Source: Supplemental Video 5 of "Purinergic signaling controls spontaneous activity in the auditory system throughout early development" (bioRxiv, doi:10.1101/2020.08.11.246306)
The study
The authors examine spontaneous electrical and calcium activity in the mouse cochlea and auditory midbrain before hearing onset, asking when it appears and what drives it.

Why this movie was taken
To film spontaneous activity of spiral ganglion neurons (SGNs) in cochlear pieces cultured for 2-6 h from Snap25-T2A-GCaMP6s mice. GCaMP6s (green, brighter when calcium rises) is expressed in the SGNs. Four panels, each a separate preparation: top left E16 apex, top right P0 apex, bottom left E16 base, bottom right P0 base (the legend gives E16.5; P0 is the day of birth). Dotted outlines in the opening frame mark the SGN region; they are annotations and are absent from the last frame. No drug or stimulus is mentioned for this movie. Confocal, room temperature, acquired at 1 frame per second; the last frame is stamped 300 s. The full acquisition field was 708 µm wide, but panel scaling or cropping is not stated and there is no scale bar.

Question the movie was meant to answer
What does spontaneous calcium activity in SGNs look like in space and time at each age and cochlear position?

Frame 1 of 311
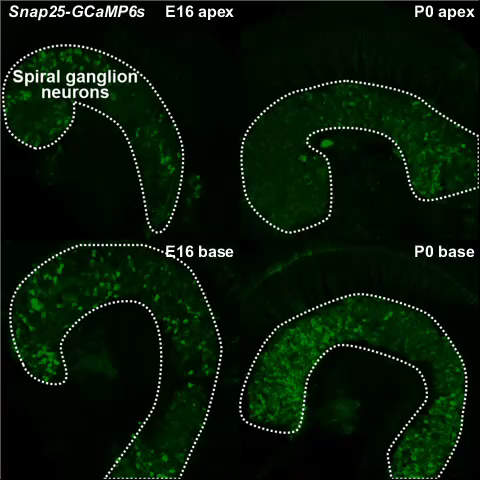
Spiral ganglion neurons (SGNs) are bipolar: a peripheral process reaches the organ of Corti and a central axon carries spikes to the brainstem. Mice do not hear until nearly two weeks after birth, yet in prehearing cochleae supporting cells are known to release ATP periodically, which acts back on their own P2RY1 receptors, releases potassium and depolarizes nearby inner hair cells [PMC7015667]. The hair cells then release glutamate, making neighbouring SGNs fire together. Because the cochlea generally matures from base to apex, comparing ages and positions can show when SGNs begin to act as local groups, as that hair-cell drive would predict, rather than singly.

The opening picture is a still that is held on screen, so it shows where GCaMP6s signal was high over an unstated period rather than at one instant. The E16 ganglia contain scattered somata with high signal among dim neighbours, more numerous in the base, as expected if neurons differ individually in calcium level or reporter expression. At P0, the signal is denser and more regional: in the base, two broad stretches of ganglion outshine the dimmer tissue between them, and in the apex one end is brighter than the rest. Faint radial fibres cross toward the sensory epithelium at P0, probably SGN peripheral processes. A still cannot separate calcium transients from steady differences in resting calcium, indicator expression or focal depth, so neither synchrony nor hair-cell drive is established yet.

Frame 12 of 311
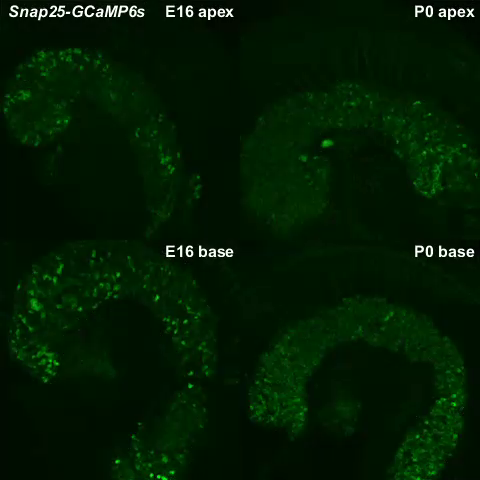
The live recording now begins, about 1 s in, and the P0 basal ganglion is close to rest. Its near end is only modestly above the dim mid-turn, the far stretch holds scattered brighter somata, and neither the band along the sensory epithelium nor the radial fibres are lit. The earlier picture was a still, so the dimmer near end and band here are not a decay that was watched, and they say nothing about a burst having just ended.

At E16, largely the same scattered somata are bright as in the still, at both positions, so much of that mosaic probably reflects sustained calcium or uneven indicator expression. In the P0 apex, the somata at the inner tip of the brighter arm form the most active-looking cluster, with only faint fibres in view. Whether those cells are firing together or simply rest at a higher level cannot be told until the signal changes.

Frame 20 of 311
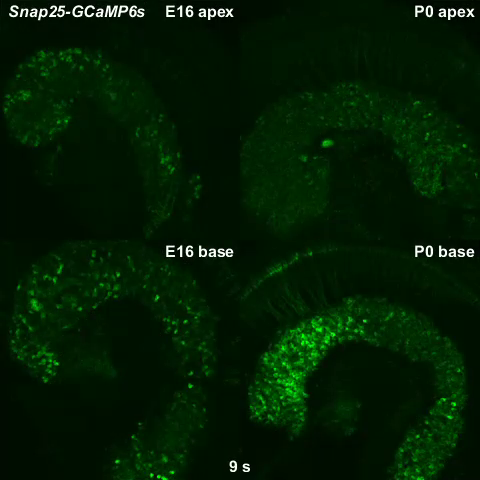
In the P0 base, neighbouring SGNs now fire as a group. At 5 s a short stretch of the band along the sensory epithelium, probably peripheral endings, a bundle of radial fibres beneath it and scattered somata in the facing shoulder and adjoining mid-turn all brighten. They rise within the same one-second step, so which compartment led is unresolved. By 9 s hundreds of somata are bright. Recruitment spreads from the shoulder to the near end, which joins at about 7 s together with the endings nearest to it, while the far stretch stays at its earlier level.

Radial alignment of endings, fibres and somata fits local hair-cell glutamate release, and the spread over seconds resembles the slow supporting-cell drive known from postnatal cochleae.

In the P0 apex, the inner-tip somata that were bright at 1 s fade clearly by 9 s while the rest of the arm and the crest hold steady. That cluster was therefore in the tail of a local transient rather than at a steady high level. The E16 mosaics barely change.

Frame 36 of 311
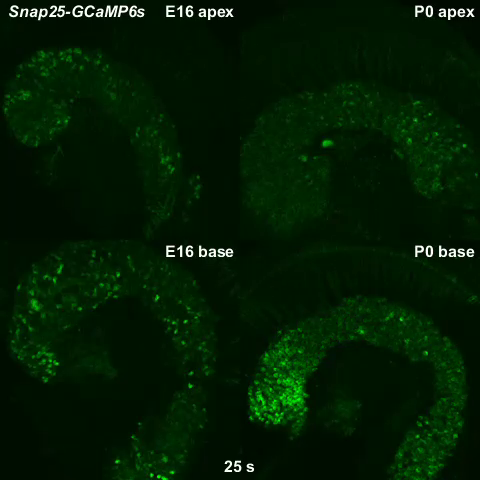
The P0 basal burst peaks in sequence and then ends in roughly the order it began. Shoulder somata peak at about 10-12 s, near-end somata at about 14 s and those at the tip of the near end at 17-19 s. The shoulder's endings peak first, at about 9 s, and are almost dark by 16 s while the somata still glow. Excitatory drive there has probably stopped by then, with the cell bodies lagging because their larger volume clears calcium slowly and GCaMP6s itself decays over seconds.

Endings at the near-end edge of the field start later, peak at about 12 s and remain faintly lit until about 22 s. Drive therefore seems to shift along the epithelium in step with the ganglion, rather than switching on and off everywhere at once. Endings facing the very tip probably lie outside the field.

Scattered mid-turn somata brighten singly, and a small spot lights at the far end of the epithelial band without an obvious matching ganglion burst. In the P0 apex, a few somata in the brighter arm stand out, with no comparable group event yet. The E16 mosaics remain essentially unchanged.

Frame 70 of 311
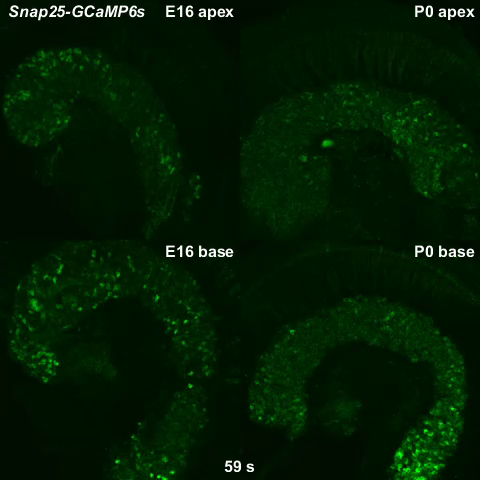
A different group of P0 basal SGNs is now active. The near-end burst decays steadily from 25 s and is close to its dim background by about 42 s, while the far stretch, which sat out that burst, fires in its turn. Some of its somata brighten at about 36 s and subside by 42 s, then the group begins to rise at about 55 s and is strongly lit at 59 s. Separate stretches of ganglion thus take turns, as expected if each follows its own local patch of hair cells. No wave crosses the mid-turn between them, where only single somata flicker. The epithelium facing the far stretch lies largely outside the field, so its input cannot be checked.

P0 apical SGNs produce two weak group events. The inner-tip somata rise from about 26 s, peak at 30-31 s and fade by about 40 s, as a few facing endings or fibres brighten slightly. At 59 s a different part of the arm rises, nearer the crest, with radial fibres brightening over it. Neighbouring apical stretches can thus also be driven separately, with smaller calcium rises or fewer cells. The E16 ganglia show no comparable group event; one or two E16 basal somata brighten alone for tens of seconds.

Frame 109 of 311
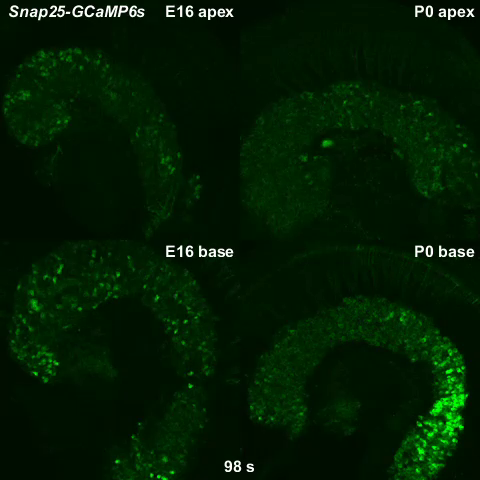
Further groups of P0 basal SGNs now take their turn. The far stretch peaks at 65-68 s and loses about half its rise by 79 s, but its somata then stay moderately active rather than returning to rest. The mid-turn neurons follow with a weaker, sparser event: a small spot and its fibre light along the epithelial band from about 71 s, several discrete radial fibres join by 85 s, and many facing somata are moderately bright at 86-88 s before fading. Patchy endings and partial recruitment suggest that only some hair cells there were driven, or driven weakly, though mid-turn SGNs clearly do more than flicker singly.

From 93 s a much stronger burst fills the flank between mid-turn and far stretch, reaching its peak at 97-98 s. It overlaps the far group but includes neurons that were less active at 59 s, so group borders shift from event to event, as expected if the driving patch varies in place and size. Its facing epithelium is out of view.

The P0 apical event has subsided, somata and fibres together, confirming it as a transient. The E16 apical mosaic holds steady, but in the E16 base a local patch of neighbouring somata begins to brighten together at about 95 s and is still rising at 98 s.

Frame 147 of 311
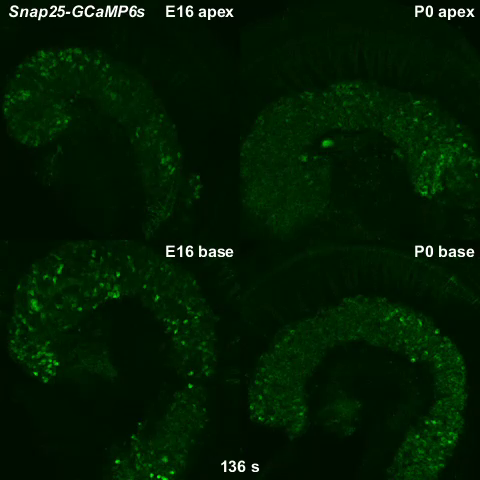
E16 basal SGNs produce a local group event. In one stretch of the ganglion, some 10-16 neighbouring somata that had been dim or moderately bright rise together from about 95 s, peak at 102-103 s and return toward baseline by 110 s, while the rest of that mosaic holds. No facing fibres light, and the rises are several times smaller than in a P0 basal burst. Neighbouring SGNs can thus share activity before birth, though weakly and in small numbers; whether hair cells drive it is not shown here. A few other E16 basal somata along the inner ganglion edge brighten on their own at 134 s.

The P0 basal SGNs return to a quiet state between large bursts. The flank and far-stretch burst fades from 99 s and is near background by 110 s, so drive to those neurons probably stopped around 98-100 s. Activity then shrinks to a few cells: an ending and its fibre light at about 110-117 s with several roughly facing somata, several far-stretch somata glow at 117 s, and at 130 s a small spot lights along the band while a few flank somata brighten. One or a few hair cells driving their own SGNs could explain this, but matching timing alone cannot link spot to somata.

In the P0 apex, a compact group at the inner tip of the brighter arm starts to rise at about 134 s, with its peripheral input out of view.

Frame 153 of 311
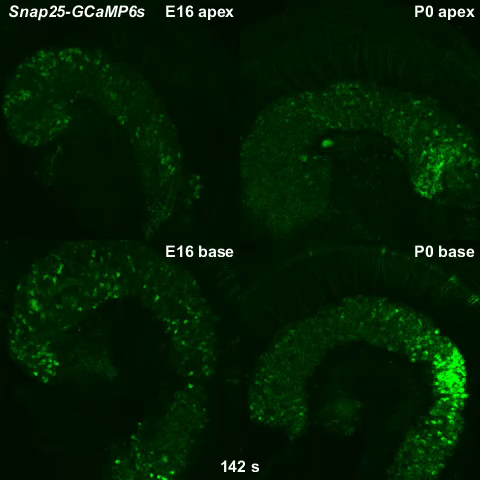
P0 basal SGNs of the flank fire again, about 45 s after the last burst there, but the active group has moved toward mid-turn: only about half of the ganglion area driven at 98 s takes part now. Overlapping but shifted groups are expected if the driving patch of hair cells varies in position. A few somata lift at 138-139 s, a compact core is clearly active at 140 s, and by 142 s dozens of neighbours are intensely bright. The core's edges are sharp, with weaker recruitment toward the mid-turn and far stretch. The core's facing epithelium is still out of view, but radial endings nearest it brighten at 141-142 s, after the somata. That could reflect drive spreading outward to neighbouring hair cells. Small spots also light on the mid-turn epithelial band without a matching ganglion burst.

In the P0 apex, the inner-tip group builds from 134 s into a dense, bright burst by 141 s, somewhat more slowly than the basal burst, so apical neurons can also be strongly co-driven. The E16 basal inner-edge somata fade from their peak at 135 s. In the E16 apex, a tight clump of three or four spots, probably neighbouring somata, lights within one second at 137 s and is already fading by 142 s, a very small co-active group rather than a P0-like burst.

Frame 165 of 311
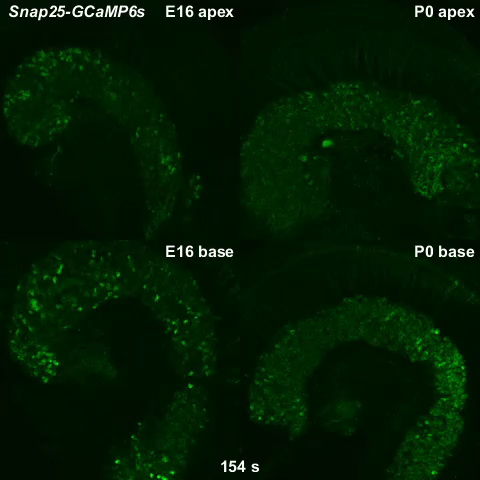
The P0 basal flank burst ends as one local event lasting about 12-15 s. The core SGNs are brightest around 142-144 s, still intense at 146 s, clearly dimmer by 148 s, and only modestly above their neighbours by 152-154 s. The radial endings nearest the core and the spots on the mid-turn band stay lit to 146 s but have mostly faded by 148-150 s. Peripheral drive therefore probably stopped around 146 s, leaving calcium clearance and slow GCaMP6s decay in the somata. The core dims largely in place, with no wave into the mid-turn, unlike the shifting near-end burst.

In the P0 apex, the inner-tip group peaks at 141-143 s, declines slowly from about 145 s and is a diffuse, moderate glow by 152-154 s. A separate, weak and diffuse rise spreads along the crest toward the opposite arm, strongest at about 148 s, with no clearly lit fibres; it may be weak shared drive over a broad stretch. The overlap in time with the basal burst is coincidental, since these are separate preparations.

The small E16 apical clump has faded by about 149 s, another brief local transient. Neither E16 ganglion shows a group burst, and their mosaics largely persist.

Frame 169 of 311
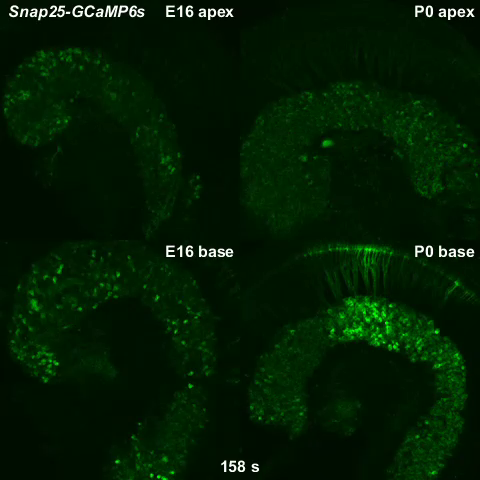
The mid-turn SGNs of the P0 base now fire as one dense, local group, about ten seconds after drive to the neighbouring flank ended. They are quiet at 156 s. By 157 s a stretch of endings on the epithelial band, the radial fibres beneath it and the facing somata have all risen, and at 158 s all three are intense. Fibres and somata line up radially, the clearest sign yet that one patch of hair cells drives its own SGNs, though endings and somata rise within the same one-second step, so their order is unresolved. The lit band lengthens from its first bright stretch, mainly toward the near end, probably as more hair cells are recruited, while near-end somata stay quiet.

The weak, sparse mid-turn event at 72-85 s therefore reflected modest drive on that occasion, not poorly responsive neurons. Whether the earlier flank burst helped trigger this one is unclear.

In the P0 apex, the inner-tip group fades close to its neighbours' level. The E16 mosaics do not visibly change.

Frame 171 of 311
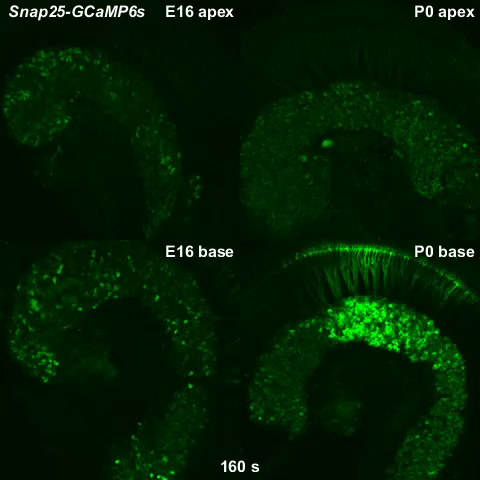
The mid-turn burst in the P0 base is still building and recruiting, so excitatory drive to these SGNs has probably not stopped by 160 s. Somata already active at 158 s become intensely bright, and dimmer neighbours between them fill in, making the group denser as well as wider. More radial fibres light on the near-end side, and by 160 s a few somata along the outer edge of the shoulder rise, while most of the near end stays quiet.

Recruitment also extends toward the flank, which corrects my view that it went mainly toward the near end. A separate small patch of endings there, already lit at 158 s, grows into a row, and weaker endings now bridge it to the mid-turn band. Adjoining flank somata rise moderately. Two nearby sites of hair-cell drive, or one broad uneven one, could explain this; supporting cells are unlabelled, so the source is unseen.

The P0 apex and both E16 ganglia show no group event.

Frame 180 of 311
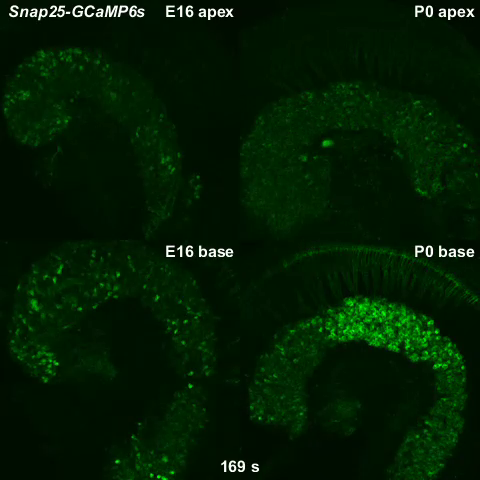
The mid-turn burst in the P0 base has passed its peak, and excitatory drive to these SGNs probably stopped around 164-166 s, after some 8-9 s. The somata stay intensely bright, with further flank-side cells filling in, until about 164 s. Meanwhile the epithelial band and radial fibres, strongest at 160-163 s, are fading by 164-166 s and faint by 168 s. Somata dim clearly only from 168 s and still stand well above the near end at 169 s, the same peripheral-first decline as in the first burst.

Flank-side endings outlast the brightest mid-turn ones and remain faintly lit at 169 s, so the two stretches may have been driven by partly separate hair-cell patches. The group dims largely in place, and the near end gains only scattered active somata along its outer edge, so the burst stays local.

In the P0 apex, a tiny spot at the inner tip brightens at 162-163 s and fades, probably one or a few cells. The E16 mosaics do not visibly change.

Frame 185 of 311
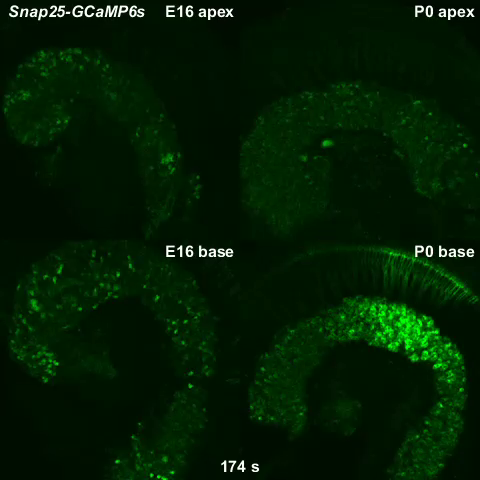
Part of the P0 basal mid-turn group is driven again before its calcium has recovered. Endings and radial fibres facing its flank-side half have fallen to about a third of their first peak at 170 s, begin to rise again at 171 s and are bright by 172-174 s. The facing somata turn upward in the same second and reach intense levels by 174 s, adding to calcium left from the first burst. Peripheral input therefore weakened or paused for only about 5 s; because the endings never went dark, a complete stop is not shown. Either way, these SGNs, their synapses and the source of drive can respond strongly again within seconds.

Shoulder-side somata that shared the first burst keep dimming, and their fibres stay faint. This supports partly separate hair-cell patches that can act together or apart. Fibres are again strongest in two clusters with weaker ones between, suggesting the same two sites or one uneven patch.

In the E16 apex, a small clump of neighbouring somata brightens within one second at 172 s, at a different place from the clump of 137 s. Too few cells join, with no lit fibres, to call it a P0-like burst, but a second such event strengthens the hint of very local co-activation. The E16 base is unchanged apart from one soma, and the P0 apex shows no group event.

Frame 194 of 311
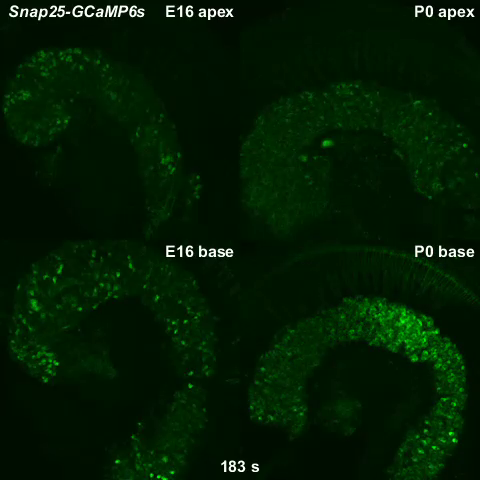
The repeat burst in the P0 base ends as the first did, so drive to these mid-turn and flank-side SGNs probably stopped around 178-180 s, after some 7-9 s. Endings and radial fibres stay bright to 177 s, weaken by 178-180 s and are faint by 182-183 s. The somata remain intense to about 178 s and dim clearly by 182 s, again lagging their processes. The similar duration and decay suggest that the source delivers a comparable pulse even after a pause of about 5 s.

Meanwhile, scattered far-stretch somata brighten from about 177 s and are distinct by 183 s, with dim neighbours between them. This could be weak, partial recruitment or the start of another group event; their peripheral input is out of view.

The small E16 apical clump has dimmed by 183 s, confirming a brief local transient, though a shared trigger is unproven. The E16 base holds its mosaic, and the P0 apex shows no group burst, only a faint rise in a few inner-tip cells.

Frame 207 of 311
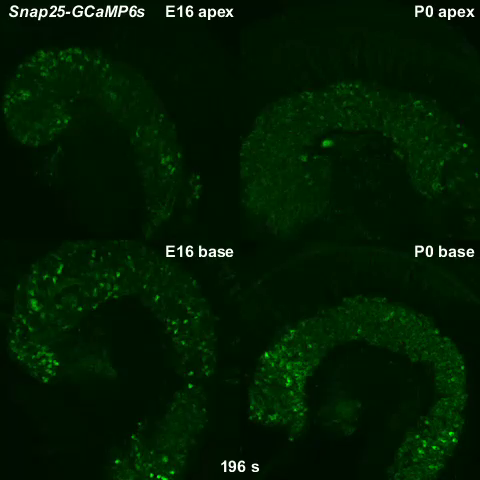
The P0 basal SGNs hand activity to the opposite side of the ganglion. The mid-turn and flank-side somata keep dimming with no renewed input: their fibres fade out between 185 and 190 s and the cell bodies are near background by 190 s, about ten seconds after drive probably stopped.

After a brief lull, the near-end SGNs fire together. Only scattered outer-edge somata stand out at 194 s, but by 196 s dozens are bright, from the near end toward the shoulder's inner edge, with dim cells among them. This is the first clear group event noted there since the opening burst. Recruitment may be partial or just starting. Only one small, faint spot on the epithelial band facing the shoulder begins to light, at 195-196 s, about a second after the first near-end somata, so most of the driving hair cells probably lie outside the field. No wave crosses from mid-turn.

The far-stretch rise stays confined to scattered bright somata, favouring weak or partial recruitment over the start of a full burst. The P0 apex and both E16 ganglia show no group event.

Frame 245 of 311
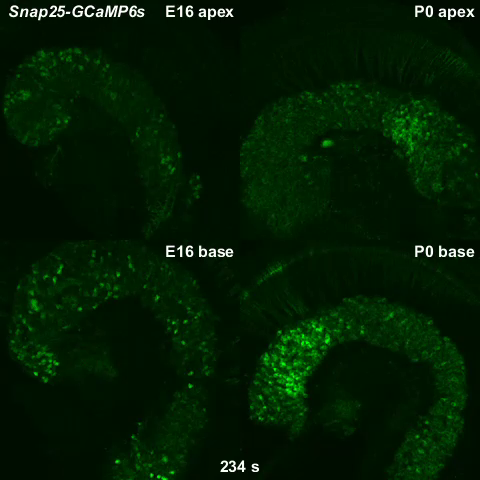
P0 basal SGNs at the near end and shoulder fire a dense group burst again. The 196 s event stayed partial: its peak moved from near end at 198 s to tip at 201 s, with a small spot on the facing epithelial band lit from about 196 to 203 s, and it was close to background by 209-210 s. The ganglion there then stayed quiet until 229 s. The new burst starts in near-end somata at 229-231 s, before any ending or fibre lights in view, and reaches the shoulder at 232-233 s, as facing fibres and a short stretch of the band light. By 234 s the shoulder is intensely bright and the tip only moderately so. Recruitment so far runs from near end toward the shoulder, opposite to the opening burst, probably as neighbouring hair cells join a source that began out of view.

Far-stretch somata dimmed by 202 s, and several rise again from 215 to 228 s: repeated sparse transients rather than lasting activity.

P0 apical SGNs show a weak, broad rise along the crest at about 208-222 s, then a dense group event in the brighter arm that starts at 227 s and peaks at 232-233 s. Its facing fibres light clearly, the best view yet of apical peripheral input during a burst. A few E16 basal somata brighten faintly together at about 202-208 s, without lit fibres; otherwise the E16 mosaics persist.

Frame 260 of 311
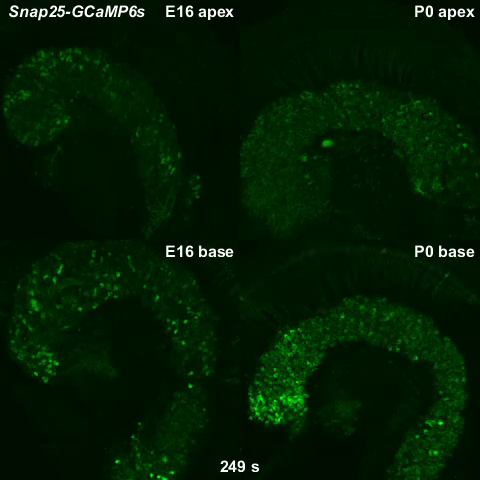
The P0 basal shoulder burst runs its course, and late activity settles at the near-end tip. Shoulder and near-end somata peak together at about 238 s while the lit epithelial band and radial fibres extend both toward mid-turn and to the near-end edge of the field, so hair-cell drive is probably still recruiting until then. Most endings and fibres have faded by 242-243 s and are almost dark by 246 s; the somata follow more slowly.

Tip somata, only moderately active at 239 s, keep rising and are the brightest group by 249-250 s. The tip also peaked last in the two earlier bursts here, but this burst began in the near end rather than the shoulder. A late tip peak is therefore consistent while a shoulder-to-tip spread of drive is not: from its start, activity moved both toward mid-turn and toward the tip. Supporting-cell signalling along the epithelium or a separate late source at the tip could explain it, and the tip's endings appear to lie outside the field. A few far-stretch somata also brighten without their neighbours.

In the P0 apex, the arm group and its fibres decay from about 235 s, confirming a transient. A small inner-tip cluster brightens at 244-246 s and weakens by 249 s, again a separate local event. The E16 mosaics show no group event.

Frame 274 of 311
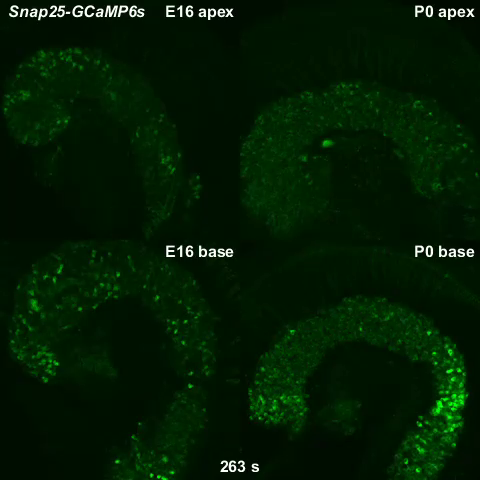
The P0 basal SGNs again hand activity to the opposite side of the ganglion. Near-end tip somata fade from 251 s and are moderately bright by 258-261 s, so the drive behind that burst has probably ended. The flank is still quiet at 258 s, but by 261 s a dense core and many far-stretch somata are active, and both are stronger at 263 s. Mid-turn never lights as a group in between, so this looks like a separate source rather than a travelling wave. Toward mid-turn the active somata are scattered among dim ones, suggesting weaker or uneven drive at the burst's edge. The facing epithelium is mostly out of view. At 262-263 s the tip somata stop fading and start to rise again while the flank is active, so two distant stretches can be driven at the same time.

During the lull, a pair of spots on the mid-turn band and thin fibres beneath them light from about 250 s while a few roughly facing somata brighten, perhaps SGNs driven by one or two hair cells.

The P0 apex settles further, and the E16 mosaics show no group event.

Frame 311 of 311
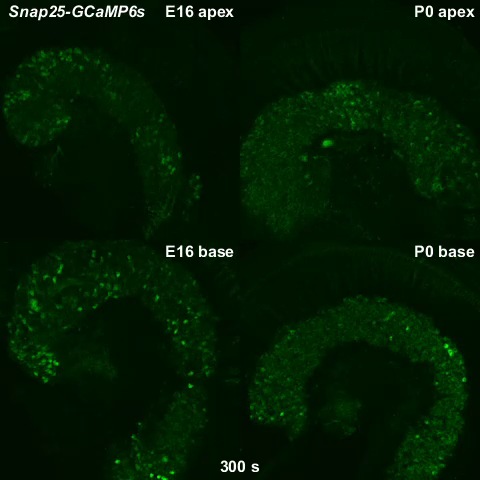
The P0 basal SGNs end the recording in a quiet spell. The flank and far-stretch burst peaks at 265-266 s, is weaker at 269 s and mostly gone by 275-282 s, so its drive probably stopped by about 269 s, with only faint spots on the nearby epithelial band. The near-end tip, meanwhile, fires a second, weaker event that peaks at about 268 s and fades by 280 s; its endings are out of view. Only small groups follow: several far-stretch somata at 288 s, largely dimmed by 294 s, and a few outer flank cells at 300 s, as a weak or narrow source might produce.

The P0 apex is now the more active ganglion. A weak rise appears at the crest and then one arm brightens diffusely by 275 s; activity is strongest near its inner tip at 280-282 s, and it subsides by 288-294 s. From about 293 s a different group lights at the crest, with facing radial fibres faintly lit, and it is still bright when the recording stops, consistent with another local hair-cell patch.

The E16 mosaics persist through this interval. Across these preparations, dense group bursts with lit fibres appear only at P0, most strongly and often in the base. E16 ganglia produced only small co-active groups without visible fibres, the largest in the base at 95-109 s. The hair-cell source remains inferred, as no blocker was used here.

